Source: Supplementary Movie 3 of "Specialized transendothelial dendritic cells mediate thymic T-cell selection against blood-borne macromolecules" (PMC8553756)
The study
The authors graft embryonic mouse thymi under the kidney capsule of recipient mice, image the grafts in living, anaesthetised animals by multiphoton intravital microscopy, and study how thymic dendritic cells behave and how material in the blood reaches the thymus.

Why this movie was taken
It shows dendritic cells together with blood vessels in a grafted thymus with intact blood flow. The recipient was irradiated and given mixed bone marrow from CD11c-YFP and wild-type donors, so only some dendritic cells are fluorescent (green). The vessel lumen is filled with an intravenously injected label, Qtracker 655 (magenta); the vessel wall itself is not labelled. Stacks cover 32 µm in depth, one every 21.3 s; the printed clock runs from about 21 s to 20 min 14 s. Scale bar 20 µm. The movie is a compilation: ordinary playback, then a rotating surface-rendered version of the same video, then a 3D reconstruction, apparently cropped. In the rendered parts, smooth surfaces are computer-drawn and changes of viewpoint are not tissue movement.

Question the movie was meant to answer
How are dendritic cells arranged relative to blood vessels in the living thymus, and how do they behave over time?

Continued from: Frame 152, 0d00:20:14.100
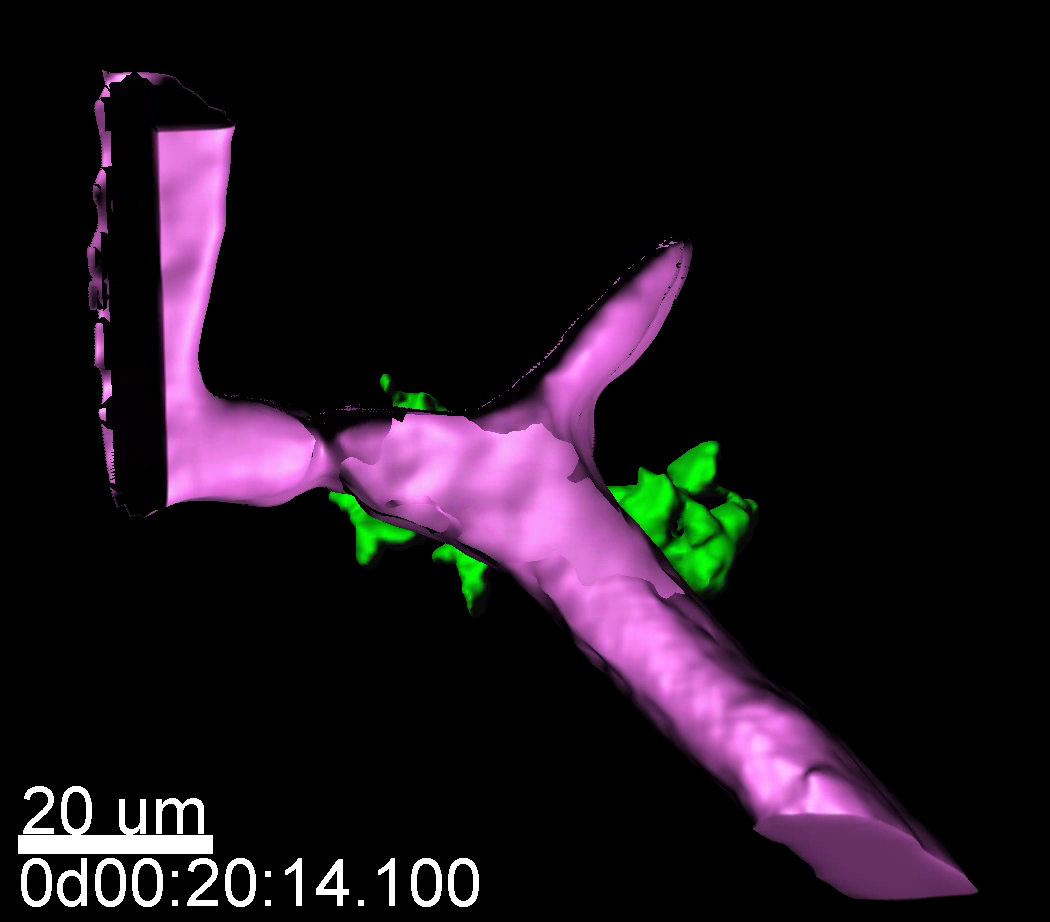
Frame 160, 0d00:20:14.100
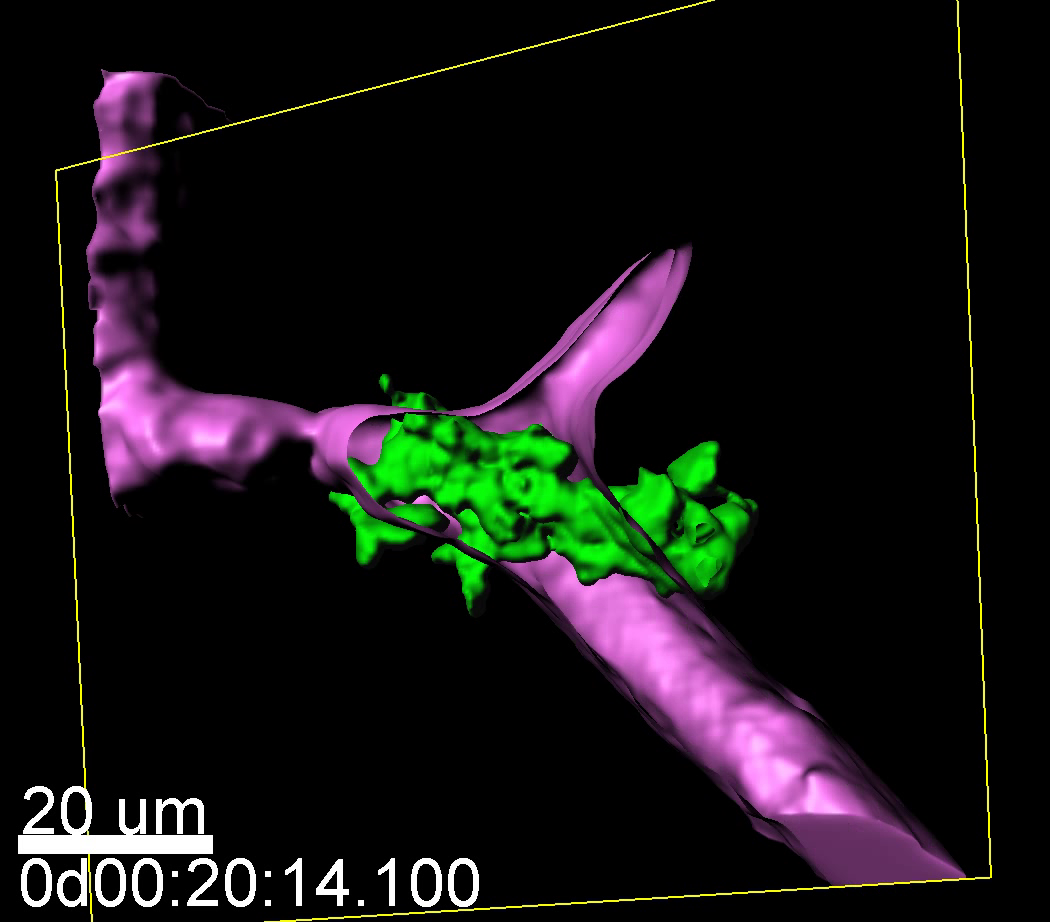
The perivascular dendritic cell mass now appears to straddle the vessel wall, lying partly inside the lumen. The clock has not moved, so this is anatomy rather than new behaviour. With the vessel intact, the central YFP body is hidden; once the near side of the Qtracker surface is cut away, that body lies in front of the far inner wall and fills much of the branch's width. It also appears to join the outer lobes past the cut rim on the flank, so the far-side-only arrangement I favoured is now less likely.

A transendothelial position would bring dendritic cell membrane into contact with plasma, allowing direct capture of blood-borne antigen for display to thymocytes. One caution remains: a body this bulky should displace Qtracker and nearly plug the branch, yet the lumen surface encloses it. Axial blur may therefore exaggerate the intrusion, and a cell indenting an intact endothelium could look similar. Labelled endothelium would settle it.

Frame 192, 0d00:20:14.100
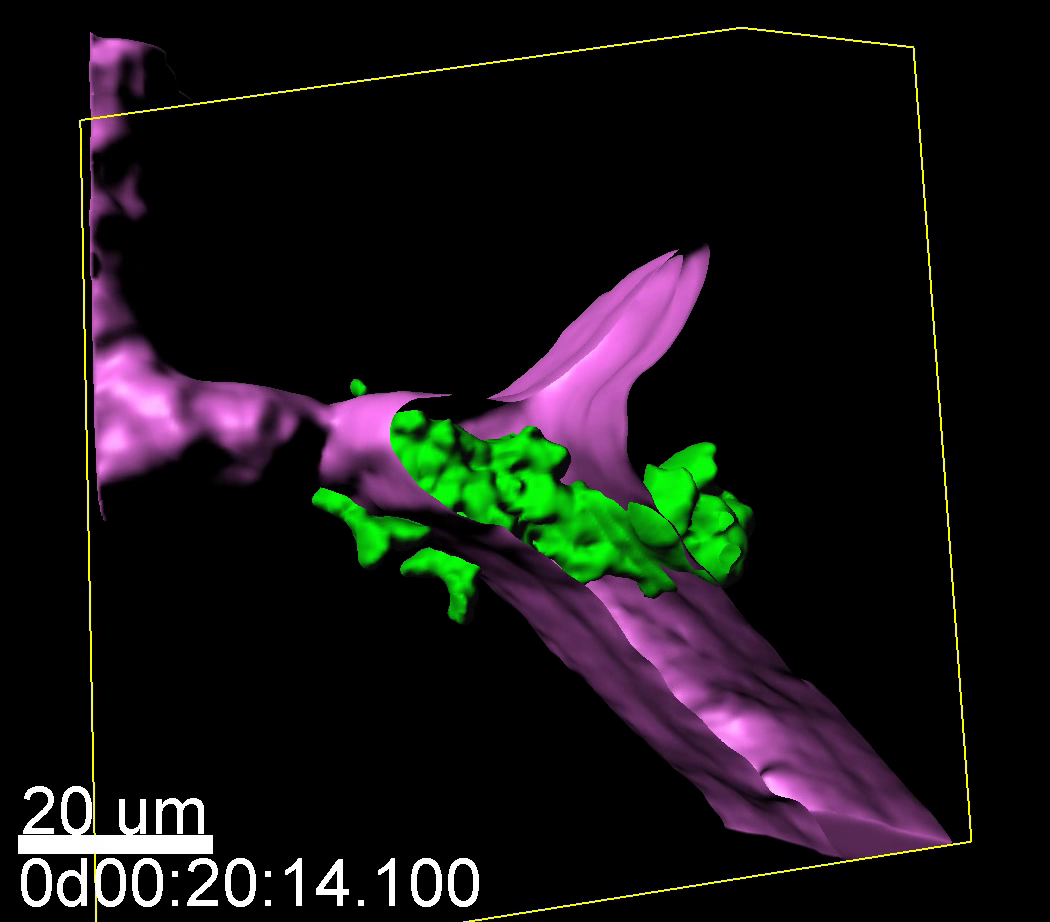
The perivascular dendritic cell mass still appears to occupy both sides of the lumen boundary. The clock stays at 20 min 14 s, so this is one fixed anatomy and no cell has moved. As the cutaway vessel turns, the central YFP body stays nested between its cut walls instead of sliding out past them. One end passes under the rim of the connecting arm's uncut sleeve, though perspective contributes to that overlap, so it is only weak evidence against a body lying behind the vessel.

On the side-branch flank, YFP reaches the cut rim with lobes just outside, as expected of a cell spanning the wall. On the opposite flank, the outer fragments look detached, but the cut may have removed their links, so they could be processes or separate cells.

The lumen's waist lies within about 10 µm of this body. It is a frozen instant of the second void, which had slowed as it neared the mass. An intraluminal dendritic cell might hinder blood cells here, but slowing alone does not show it. Axial blur and unlabelled endothelium still leave true entry unproven.

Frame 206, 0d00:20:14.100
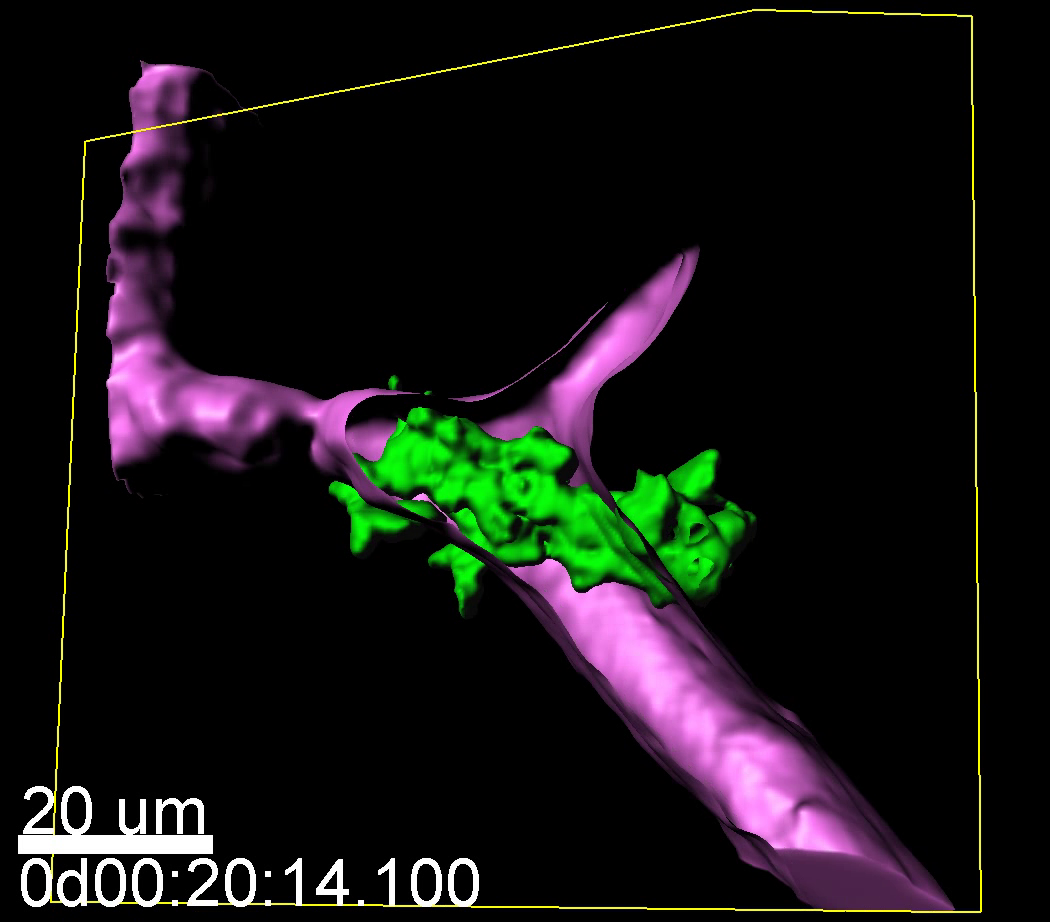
The perivascular dendritic cell mass appears to lie in the lumen at the branch while keeping lobes outside it. The clock is still at 20 min 14 s, so the turn toward the open side of the cutaway vessel exposes more anatomy but shows no cell movement.

The central YFP body nearly spans the lumen, yet Qtracker-defined inner wall is visible around its end at the connecting arm and along one edge. Plasma could therefore pass around the cell. That end sits mostly at the mouth of the uncut sleeve, not deep inside it.

On the side-branch flank, YFP abuts both faces of the cut rim. On the opposite flank, an inner lobe reaches the rim near the outer fragments, making hidden links more plausible. The larger arm's trough is free of YFP, which suggests a local intrusion that could sample blood while anchored outside. Axial blur and unlabelled endothelium still prevent proof of wall crossing.

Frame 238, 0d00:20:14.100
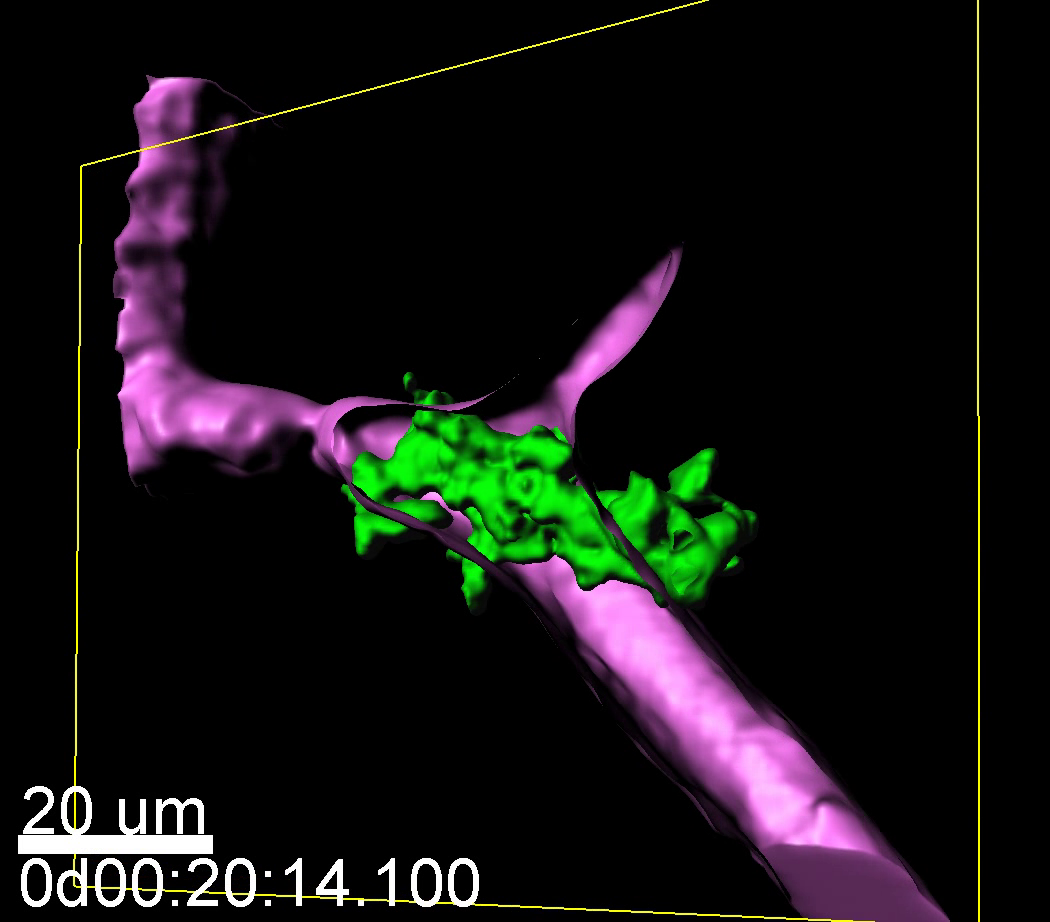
The perivascular dendritic cell mass has not moved: the clock stays at 20 min 14 s, and the vessel only tilts and partly swings back. Its central YFP body remains cradled against the Qtracker-defined inner wall, which makes a chance overlap in projection less likely.

The tilt opens a short YFP-free stretch between the mass and the mouth of the connecting arm. Inside that mouth, the lumen surface closes almost to a pinhole, so the Qtracker column is nearly interrupted at the waist. No YFP fills this constriction, so the dendritic cell itself does not plug the arm there. An unlabelled blood cell fits best, because the interruption had been moving toward the mass since 17.8 min, which a fixed narrowing of the vessel would not do.

On the flank away from the side branch, YFP now meets both faces of the cut rim, and small points also show beyond the rim toward the side branch. This fits one cell straddling the wall, although several neighbouring cells, axial blur or an indented endothelium remain possible.

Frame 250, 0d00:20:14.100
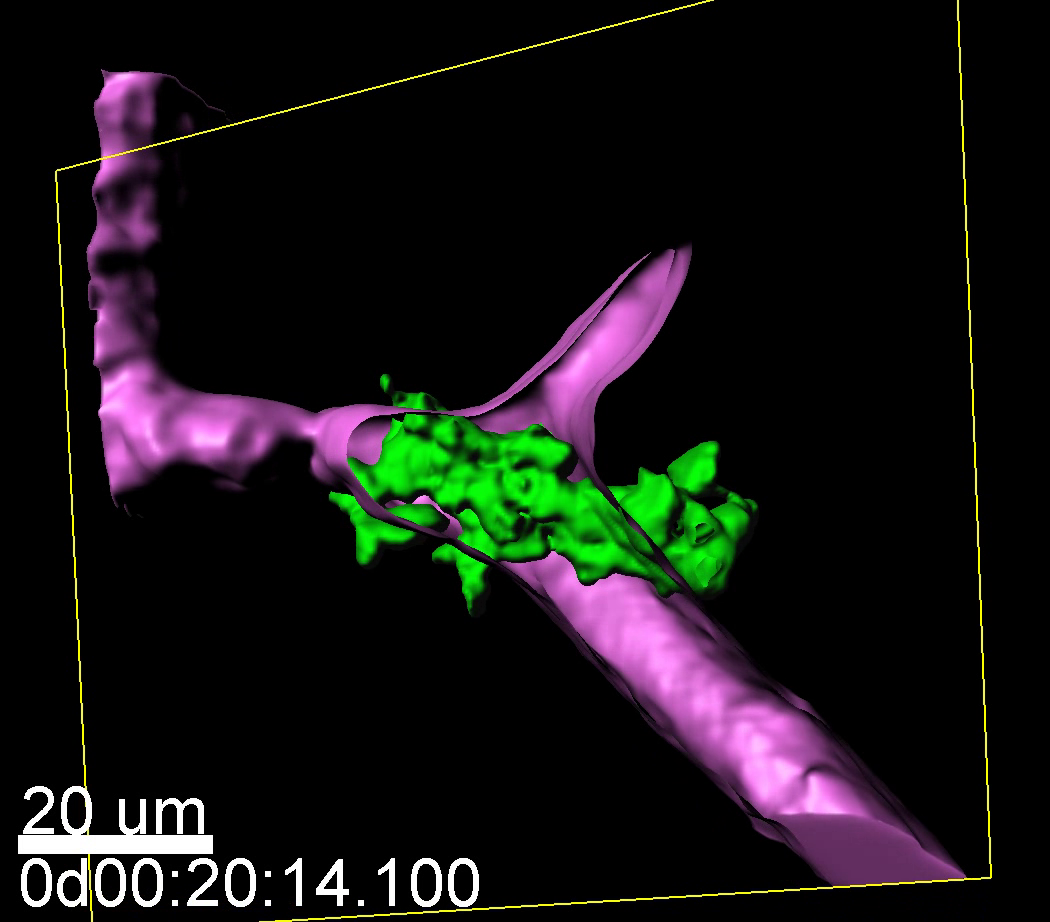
The perivascular dendritic cell mass does not move in this interval. The clock stays at 20 min 14 s, and a small turn only changes which surfaces are exposed. The central YFP body stays between the cut walls, and its end near the connecting arm, which had overlapped the rim, now sits inside it. This continues to favour a body within the Qtracker boundary over chance overlap.

The turn also opens the side branch to view as a hollow trough free of YFP that joins the main lumen. The intrusion is therefore confined to the junction, and plasma probably still has a route past the cell.

On the flank away from the side branch, the outer pieces look broader and more closely abut the rim, so calling them detached fragments undersold them. They are probably lobes of the same mass, although the joins stay hidden.

The neck of the connecting arm, only a few micrometres wide, is again free of YFP. Wall crossing still cannot be proved without labelled endothelium.

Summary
Dendritic cells in the thymus are known to show self-antigens to developing thymocytes, so a cell at a vessel is well placed to collect antigens from the blood. Here a CD11c-YFP-positive mass, perhaps several cells, stayed at a branch of a Qtracker-filled microvessel for the whole 20 min, its centre wandering only about 4 µm, while it reshaped its margins. It drew back about 9 µm along the connecting arm by 10 min and pushed out a ruffled lobe from about 8 min. A parenchymal lobe swelled, narrowed to a stalk by 13 min and was mostly withdrawn by 17 min; a small loop formed near 18 min and shrank. Adhesion with actin-driven protrusion probably explains this. A neighbouring branched cell detached at about 8.5 min and had nearly gone from view by 10.6 min. Qtracker refilled the side branch by 3.9 min, and two label-free voids moved along the connecting arm toward the mass, from 13.5 and 17.8 min. The final cutaway, fixed at 20 min 14 s, placed the central YFP body within the lumen boundary and lobes outside it.

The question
The movie answers partly. The behaviour is clear for this one site: the mass stays at the vessel and remodels locally, without crawling along it or passing by, whereas the branched cell beside it does leave. The arrangement is strongly suggested. The first frame shows overlap only, and the replay to 10 min puts most of the body on one side of the vessel in depth. The opaque and cutaway views at 20 min 14 s show the YFP body between the lumen walls, joined or closely apposed to lobes outside. This best fits dendritic cells straddling the vessel wall with access to plasma. Axial blur, unlabelled endothelium, a cutaway seen from one side only and invisible wild-type-derived dendritic cells leave true crossing, cell number and frequency unresolved, and antigen capture was not shown. Other work supports the idea: thymic dendritic cells of one subset can capture antigen injected into the blood (PMC3397991), and skin macrophages can protrude through the endothelium into the lumen (PMC4961461).

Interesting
First, the mass sits at a branch point. Junctional flow, adhesion molecules or chemokines might favour anchoring there. With one example, confidence is low; mapping many dendritic cells against branch points and randomised positions would test it.

Second, the label-free voids travel toward the mass at about 6–8 µm/min; the first paused for a minute at its edge and the second slowed nearby. That pace fits leukocytes crawling in the lumen (about 9 µm/min for CD4 T cells in glomerular capillaries, PMC5821889), and I favour this with moderate to high confidence. Whether they contact the dendritic cell is open. Similar gaps open and close across many capillaries in another graft from the same study, so they are not special to this site. Labelled leukocytes and endothelium would show what the voids are.

Third, YFP and Qtracker share much of the branch, although a bulky intraluminal cell should displace plasma label. In fixed sections from the same study, with endothelium stained, dendritic cell bodies sit outside the vessel and only small protrusions enter. The real intrusion here may therefore be smaller than the surfaces suggest; indentation of an intact endothelium or Qtracker uptake is also possible. I favour axial blur around a smaller protrusion, with moderate confidence. Electron microscopy of the same site, plus imaging after Qtracker clears from the blood, would distinguish these.

